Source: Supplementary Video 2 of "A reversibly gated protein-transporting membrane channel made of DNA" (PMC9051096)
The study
The authors design a wide square DNA channel, with or without a lid, carrying cholesterol anchors meant to attach it to lipid bilayers, and test how it behaves with artificial membranes. No living cells are filmed.

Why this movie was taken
It belongs to the dye-influx assay. Giant unilamellar vesicles (GUVs; POPC lipid, made with sucrose solution inside and glucose outside) are mixed with 20 nM of the no-lid channel carrying 64 cholesterols (LGC-N +chol) and 2 µM Atto633, a membrane-impermeable dye added outside the vesicles. Green: Cy3-labelled DNA channel. Red: Atto633. Single panel, confocal, 40x objective, about 32 °C, vesicles settled on the bottom of the slide. The printed clock (hh:mm) runs from 00:00 to 03:00 over 7 frames; the exact frame interval is not stated. Scale bar 50 µm. The companion control video uses the same channel without cholesterol. The irregular bright red or yellow objects are not identified by the paper.

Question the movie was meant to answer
Where are the channel (green) and the dye (red) relative to the vesicles, and does either distribution change over 3 h?

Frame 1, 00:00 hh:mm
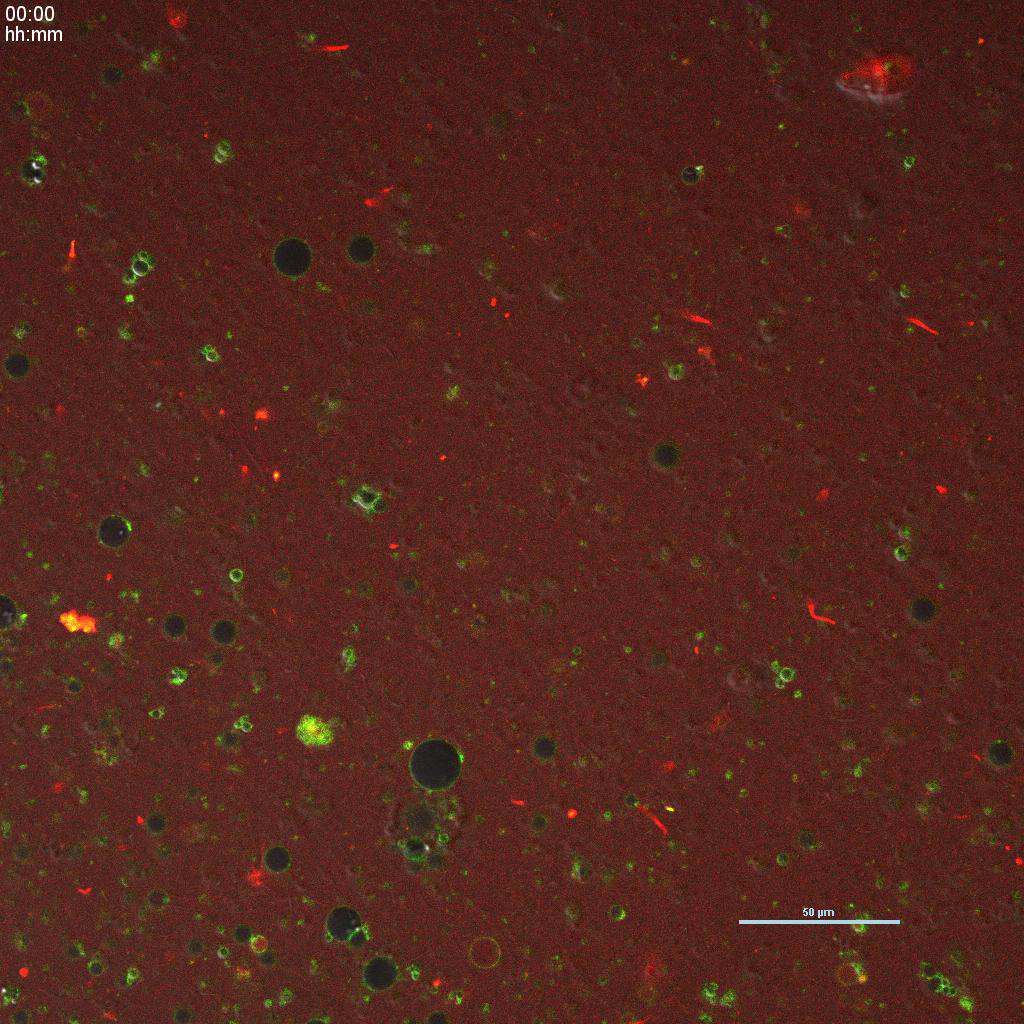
Each vesicle here is a cell-free compartment: a POPC bilayer enclosing sucrose, dense enough to sink in the surrounding glucose. Atto633 cannot cross intact lipid, so a sealed vesicle should exclude it. The DNA channel's 64 cholesterols should anchor it in the bilayer. If it then spans the membrane with its wide lumen open, dye should diffuse in down its gradient and the interior should approach the outside level. The experiment tests whether this happens over 3 h.

At the first time point, most of the larger vesicles, up to about 16 µm across, are still sealed to the dye, their lumens dark against the Atto633-filled medium. The channel has already reached membranes: Cy3 outlines many vesicles, faintly on the large ones with brighter patches where small vesicles or aggregates probably adhere, and more strongly on small, clustered vesicles. These rims show binding but cannot distinguish surface-anchored channels from inserted ones. At least one thin-rimmed vesicle near the bottom of the field already matches the medium inside; it may have filled through channels before recording began, or leaked or resealed around dye. Intermediate-looking small vesicles may simply lie partly out of focus. Dense Cy3-rich clumps are probably channel–lipid aggregates; the Atto633-bright pieces remain unidentified.

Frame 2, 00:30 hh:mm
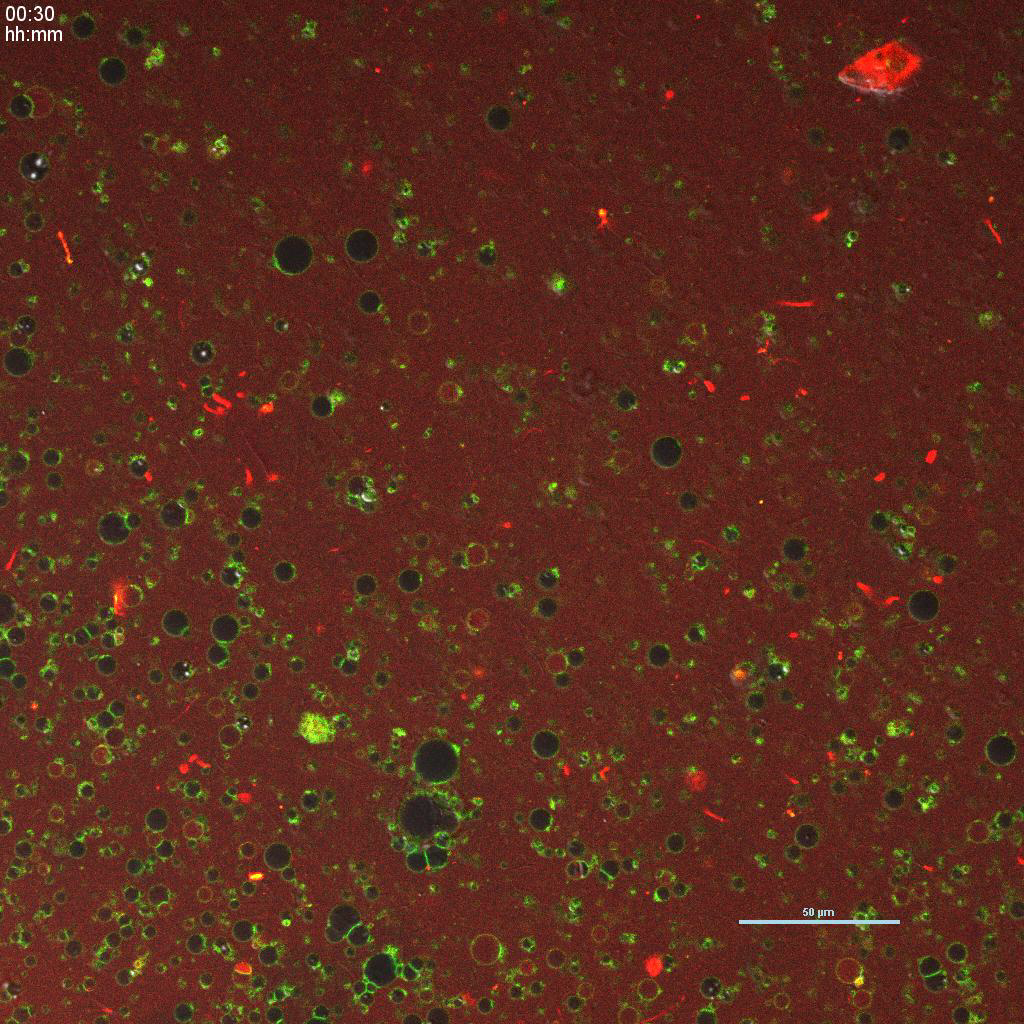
More vesicles have come into sharp view over this half hour, most densely toward the lower left, but most were probably already near the slide. About three quarters of the newly sharp dark vesicles left a blurred shadow at the same spot at 00:00. Mid-sized vesicles that stayed in place now show cross-sections wider by about 1–2 µm, while the largest narrowed slightly, as expected if the imaged plane now lies closer to the slide. Sinking of sucrose-loaded vesicles may add to this. Several that looked intermediate before are now plainly dark, supporting the out-of-focus explanation.

Cy3 outlines are stronger on many membranes, consistent with more channel binding, though better focus would also sharpen them. Channel signal is brightest where vesicles touch. Two stacked membranes would add up there, and multi-cholesterol channels might also bridge them.

The large vesicles that can be followed still exclude Atto633, so channel coating alone has not filled them. Many thin-rimmed vesicles now match the medium inside, and a few are somewhat brighter than it; the one seen filled at the start remains so. Most of the others were not clearly visible before, so they may have filled meanwhile or arrived filled; no dark-to-filled conversion can be traced.

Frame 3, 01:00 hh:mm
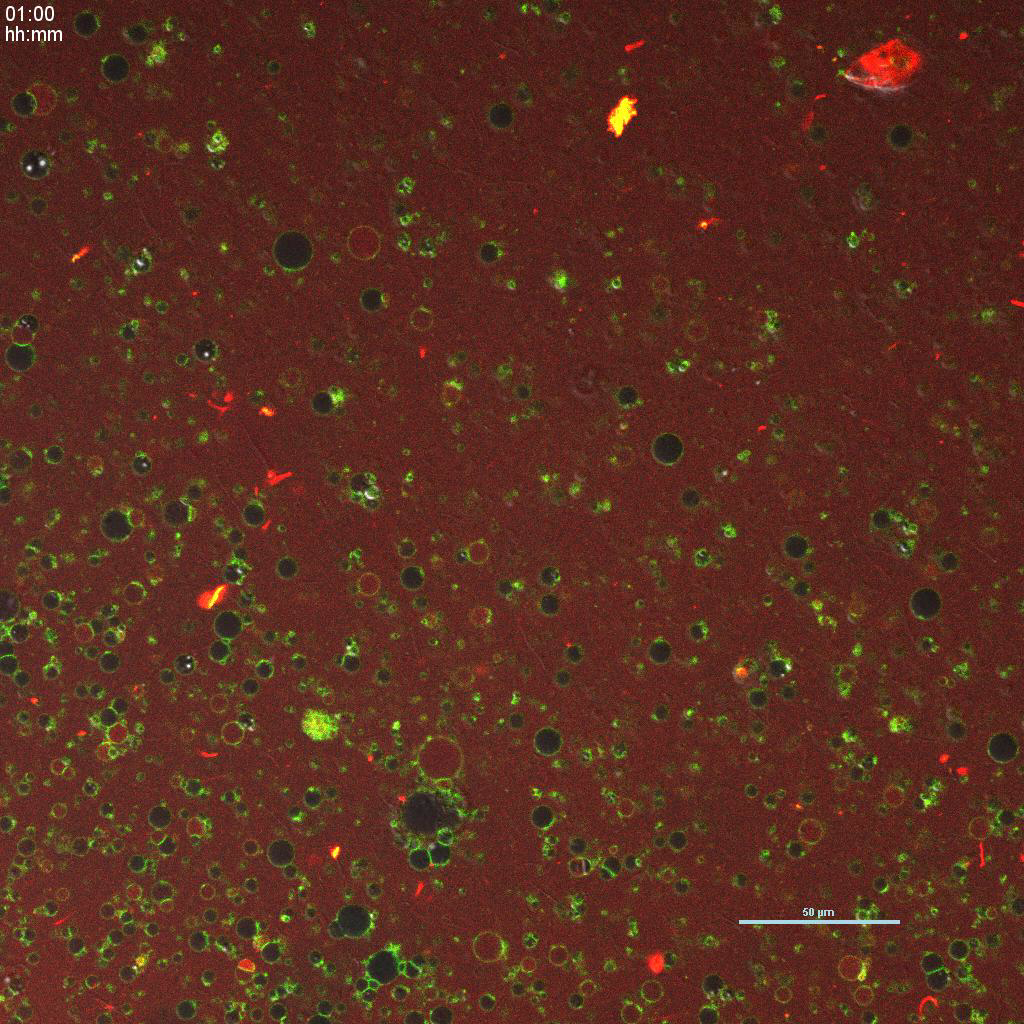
Individual vesicles have now lost their barrier to Atto633, the first conversions that can be traced. At least seven that excluded dye at 00:30 match or slightly exceed the medium at 01:00. They include one about 10 µm across in the upper field, one about 13 µm across beside the large clump, and five smaller ones of 4–7 µm. Each keeps its place, about its size and a Cy3 rim, so dye entered without lasting collapse. In related work, DNA origami pores adsorbed to vesicles at once but admitted Atto633 only after a lag, about 1 h in one example [PMC5036142].

Filling looks all-or-none: the upper vesicle's large neighbour stays dark, as do most large vesicles, and intermediate lumens are nearly absent. This suggests a rare, random permeabilising step, followed by equilibration within the 30 min between frames. A few open, wide channels could probably fill such a volume in minutes, but brief rupture and resealing could give the same result.

Cy3 brightness does not predict filling. The vesicles that filled had ordinary rims at 00:30, and many equally or more strongly coated ones still exclude dye, so binding probably differs from functional insertion. One sizeable dark vesicle at the left has disappeared, whether burst or displaced.

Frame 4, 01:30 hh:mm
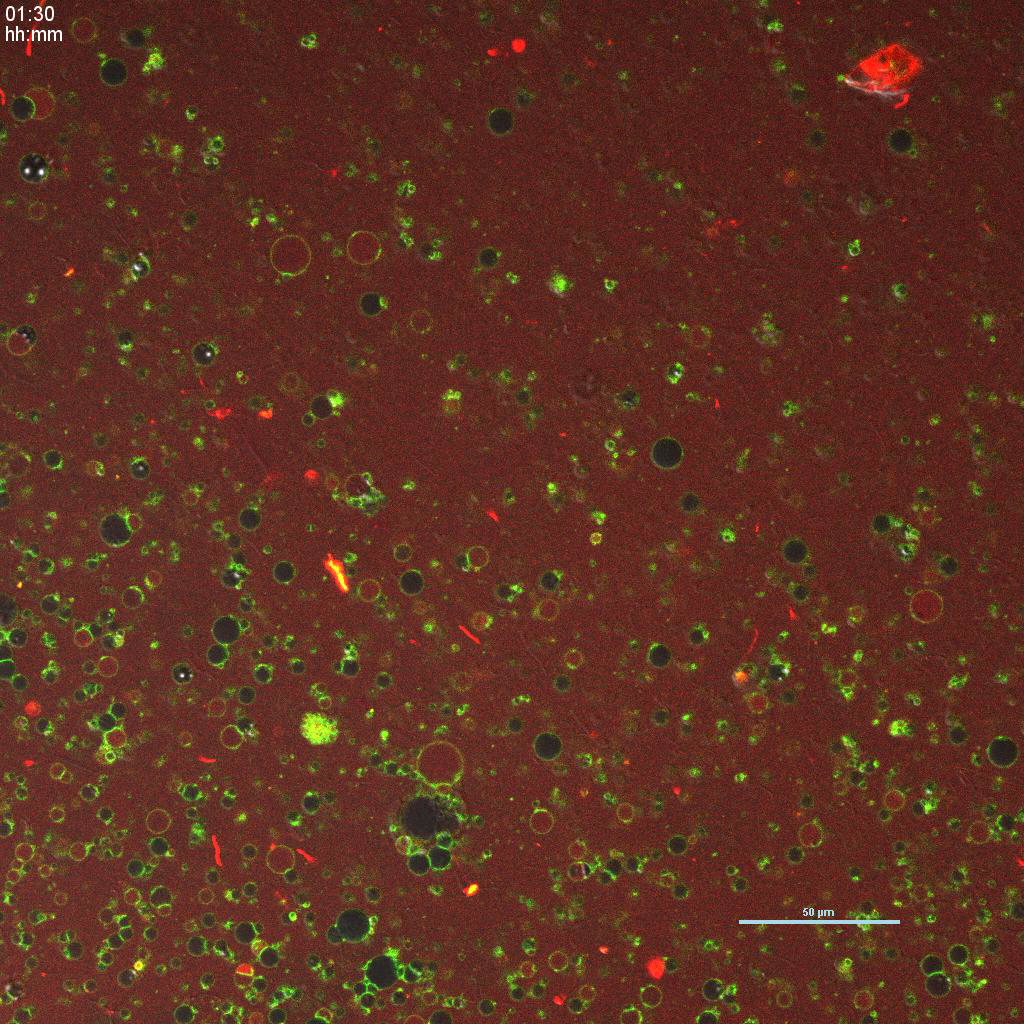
Permeabilisation is spreading one vesicle at a time, and more conversions can be traced than in the previous half hour. At least twelve vesicles that excluded Atto633 at 01:00 now match or exceed the medium. They include the roughly 12 µm neighbour of the vesicle that filled earlier, a 9–10 µm one at the right, and an 8 µm and several smaller ones around the large clump. They keep about their size and a closed Cy3 outline, and earlier-filled vesicles that can be followed remain filled.

The two upper neighbours converted in different intervals, which fits a random waiting time for each membrane, perhaps for a channel to insert after anchoring. Larger vesicles mostly look either dark or equilibrated, so entry is probably fast relative to 30 min. Transient rupture remains possible. The vesicle at the right is already about a fifth brighter inside than the medium, so dye may also be retained once it enters.

The vesicles that filled had ordinary Cy3 rims while dark, neither fainter nor brighter than those of vesicles that stayed sealed, so the amount of bound channel does not set which membrane gives way. Two dark vesicles at the left can no longer be followed, so their fate is unknown.

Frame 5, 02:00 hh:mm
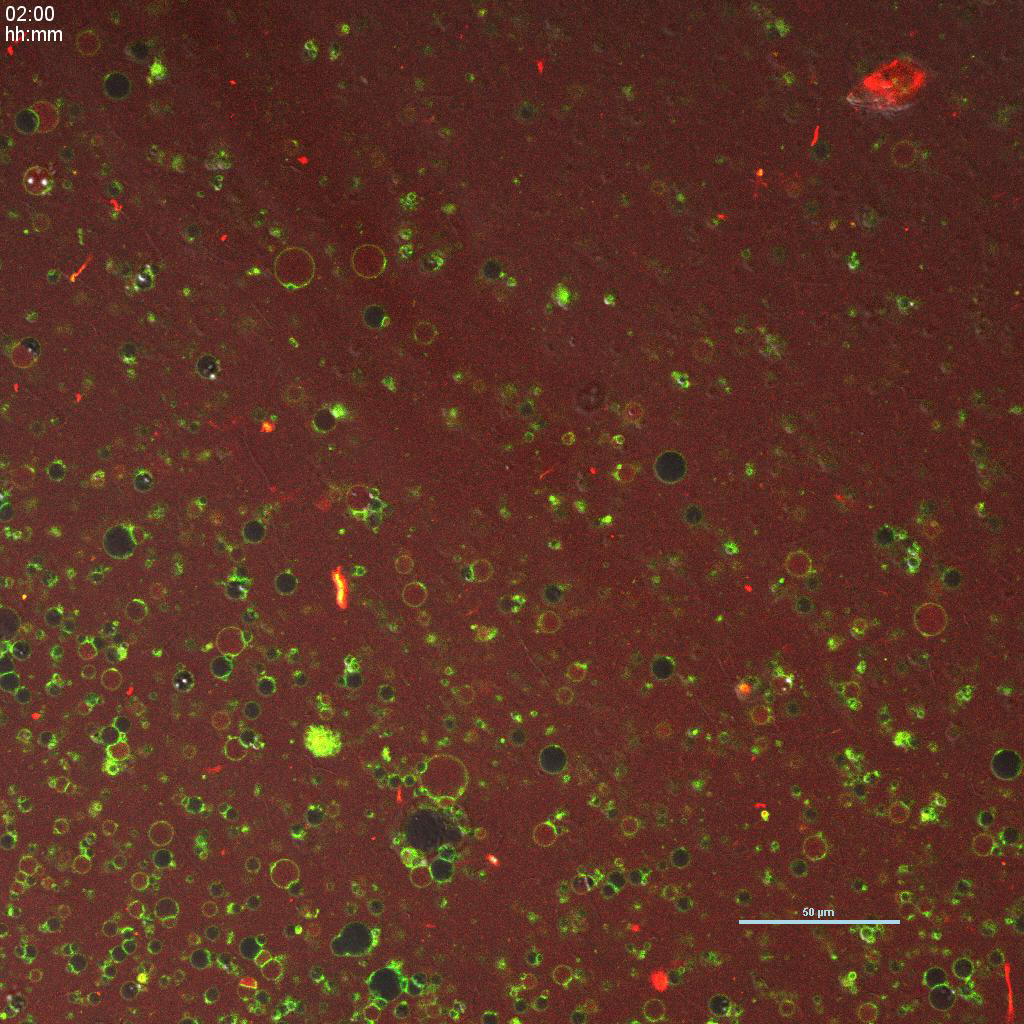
Filling continues at about the same pace, with each membrane giving way on its own. At least nine vesicles of roughly 4–9 µm that excluded Atto633 at 01:30 have now filled. They include one below the large unidentified object in the upper right, one with bright inclusions at the far upper left, two at mid-height, one in a touching pair left of centre, and one beneath the large clump. They keep about their diameter and a Cy3 outline, and the earlier-filled vesicles still in view remain filled.

The touching pair and the vesicle beneath the clump are telling, because each newly filled vesicle touches a coated neighbour that stays dark. A bath-wide osmotic or thermal shock should affect neighbours more alike, so a local event such as channel insertion is more likely, though local rupture and resealing would look the same. Many interiors settle near the medium's level, as expected for passive diffusion, but some exceed it: an older filled vesicle at the upper left is about a quarter brighter inside. Dye probably binds something within these vesicles.

Several 9–13 µm vesicles remain sealed despite Cy3 rims, so binding still does not guarantee permeability. One dark vesicle near the top is gone, its fate unknown.

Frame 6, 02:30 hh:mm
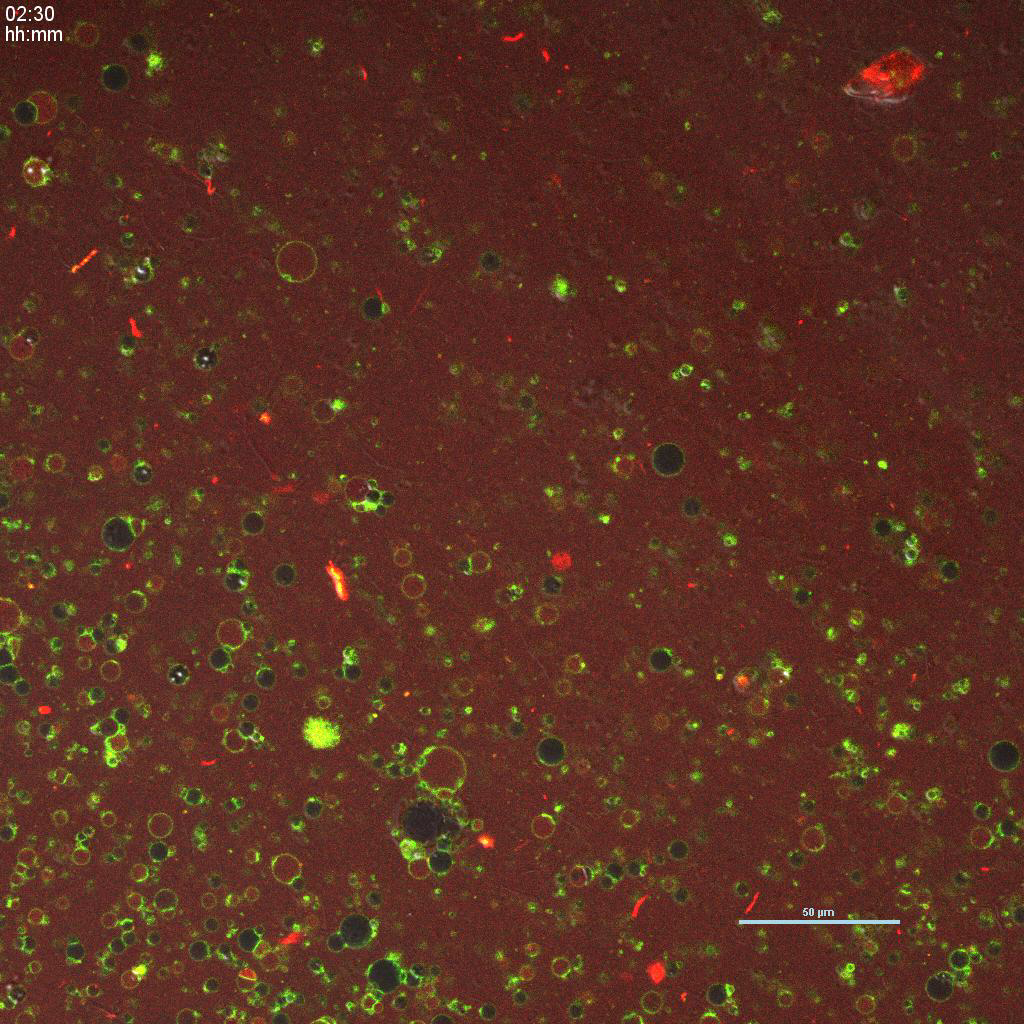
Filling continues, but fewer conversions can be traced than in the previous half hour. At least four vesicles that excluded Atto633 at 02:00 have now filled: one of about 9–10 µm at the left edge, one of about 6 µm touching a Cy3-bright aggregate, and two small ones, at the left and in the upper right. Part of the slowing is that fewer sealed vesicles are left; those remaining may also be harder to permeabilise, though the counts are small.

A few vesicles are now losing their shape. The one with bright inclusions at the upper left, which filled in the previous half hour, has a thicker, irregular, Cy3-richer outline, and a coated dark vesicle at the left edge has become a crumpled Cy3-bright mass. So channel-coated membrane sometimes collapses, rather than only admitting dye.

Other filled vesicles have left the imaged layer. The first upper vesicle to fill is gone while its 12 µm neighbour stays, and two filled vesicles at the right have vanished too. They may have burst. Alternatively, if sucrose and glucose also exchanged through the opening, they would lose the density holding them down and drift away; this movie does not track sugar. At least one dark vesicle also seems lost at the lower right.

Most of the largest dark vesicles remain sealed despite Cy3 rims.

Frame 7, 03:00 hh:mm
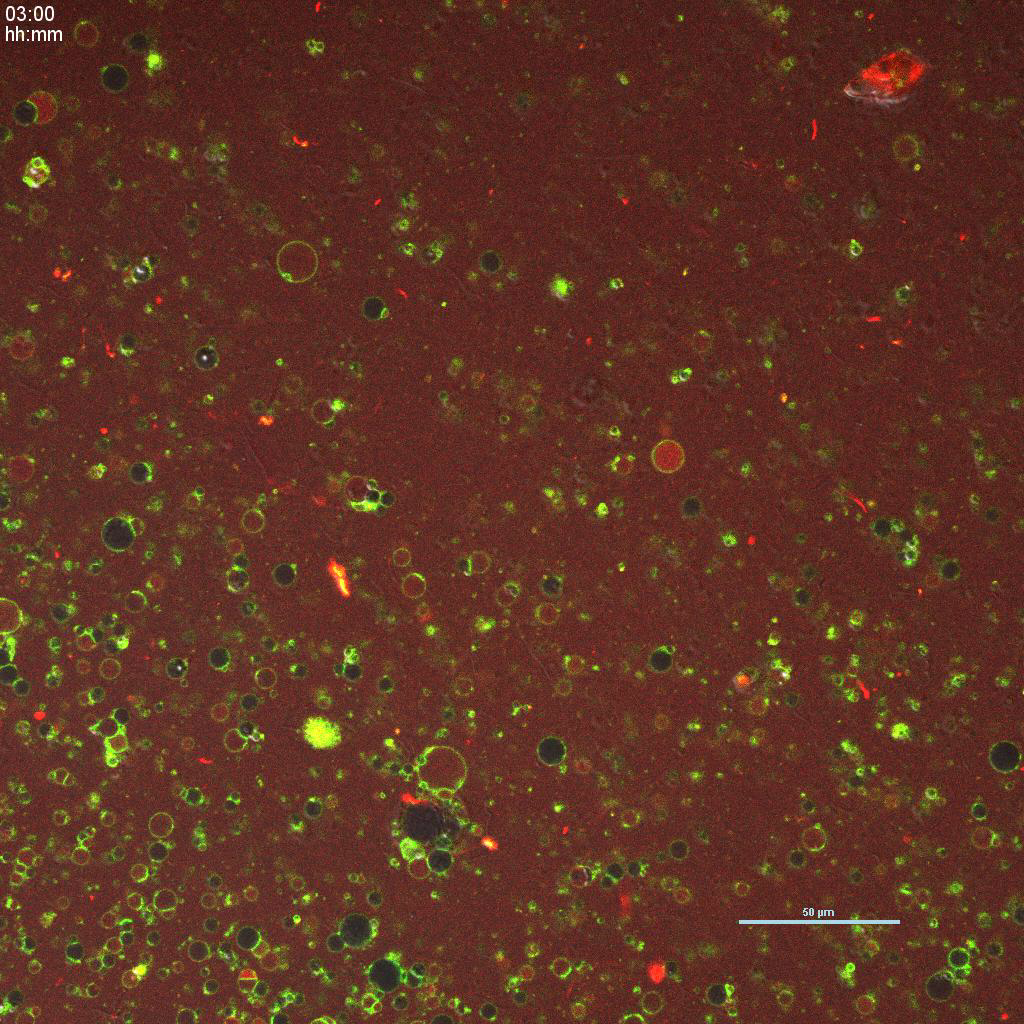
Membranes are still giving way one at a time. At least four vesicles that excluded Atto633 at 02:30 have now filled: a sealed-until-now 10 µm vesicle right of centre, and three of about 6–7 µm in the lower left. They keep about their size and a closed Cy3 outline.

The largest is about 1.5 times as bright inside as the medium, and a long-filled vesicle at the upper left has climbed to a similar level. Free diffusion alone should stop at equality. The excess may reflect dye bound to lipid or to DNA channels that entered, but this movie cannot tell. The vesicle with bright inclusions has now crumpled into a Cy3-rich remnant, so not every filled vesicle stays intact.

At least two filled vesicles of roughly 8–9 µm have left the layer, consistent with bursting or lost sucrose ballast. Several large Cy3-rimmed vesicles remain dark after 3 h, so channel binding accompanies gradual, vesicle-by-vesicle dye entry without guaranteeing it. In the cholesterol-free companion movie, vesicles gain no Cy3 outline and few lose their dark lumen through 02:30, and vesicles coated with the lidded channel stay dark for 3 h. Dye entry here therefore probably depends on anchored, open channels.

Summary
Each vesicle is a sucrose-filled POPC compartment in dye-containing glucose. Intact bilayer blocks Atto633, while the DNA channel's cholesterols should anchor it in lipid; a path through the membrane would let dye diffuse in. At 00:00, Cy3 already outlines many vesicles and most large lumens are dark, although at least one vesicle matches the medium. By 00:30 many more vesicles are sharp, probably mostly because the imaged plane lies closer to the slide, with some settling possible. Traceable filling begins between 00:30 and 01:00, with at least seven vesicles. At least twelve more follow by 01:30, nine by 02:00, four by 02:30 and four by 03:00. Most newly filled vesicles keep closed outlines, so entry does not require lasting collapse, but from 02:30 a few vesicles crumple into Cy3-rich remnants. Neighbours convert at different times, suggesting a rare local event on each membrane, possibly channel insertion. By 02:30–03:00, some filled vesicles have left the layer, while several large coated ones still exclude dye.

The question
The channel lies mainly on vesicle membranes, at contacts and in aggregates, from 00:00 onward. Outlines sharpen by 00:30, when focus also changes; on vesicles that stay sealed they then hold steady to 03:00, so net binding there has probably levelled off early. Atto633 starts mostly outside and then enters individual vesicles. The upper pair shows this best: both are dark at 00:00, one is filled at 01:00 and both at 01:30. A vesicle right of centre is dark at 02:30 and filled at 03:00. Several coated vesicles stay dark throughout. In the companion movies, channels without cholesterol leave vesicles unoutlined and mostly dark through 02:30, although a filled vesicle without Cy3 would be hard to see; lidded channels coat vesicles, yet those followed stay dark for 3 h. Entry therefore probably needs anchored channels with an open lumen. This movie alone cannot separate insertion from transient rupture.

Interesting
1. Filling looks all-or-none, and Cy3 coating does not predict it: vesicles about to fill have rims as bright as those staying sealed. Anchoring and functional insertion may be separate steps, with insertion rare. In related work, DNA pores adsorbed at once but perforated membranes after a lag [PMC5036142]. I am fairly confident of the pattern, less of the cause. Imaging every few seconds would separate steady influx from a brief burst; adding a second dye after filling would show whether the path stays open.

2. The vesicle that fills by 03:00 is about 1.5 times as bright inside as the medium, and one at the upper left rises from about 1.2 to 1.5 times over the movie. The medium does not dim, so dye probably binds lipid or DNA inside. I am confident of the excess and unsure why. Single-channel intensity measurements, dye washout and fluorescence recovery after photobleaching would help.

3. Several filled vesicles disappear, including one of the upper pair by 02:30, and one at the upper left fills and then crumples. Sugar exchange could remove their ballast, or they may burst; some dark vesicles vanish too, so confidence is low. Z-stacks and repeats with density-matched sugars would distinguish these.

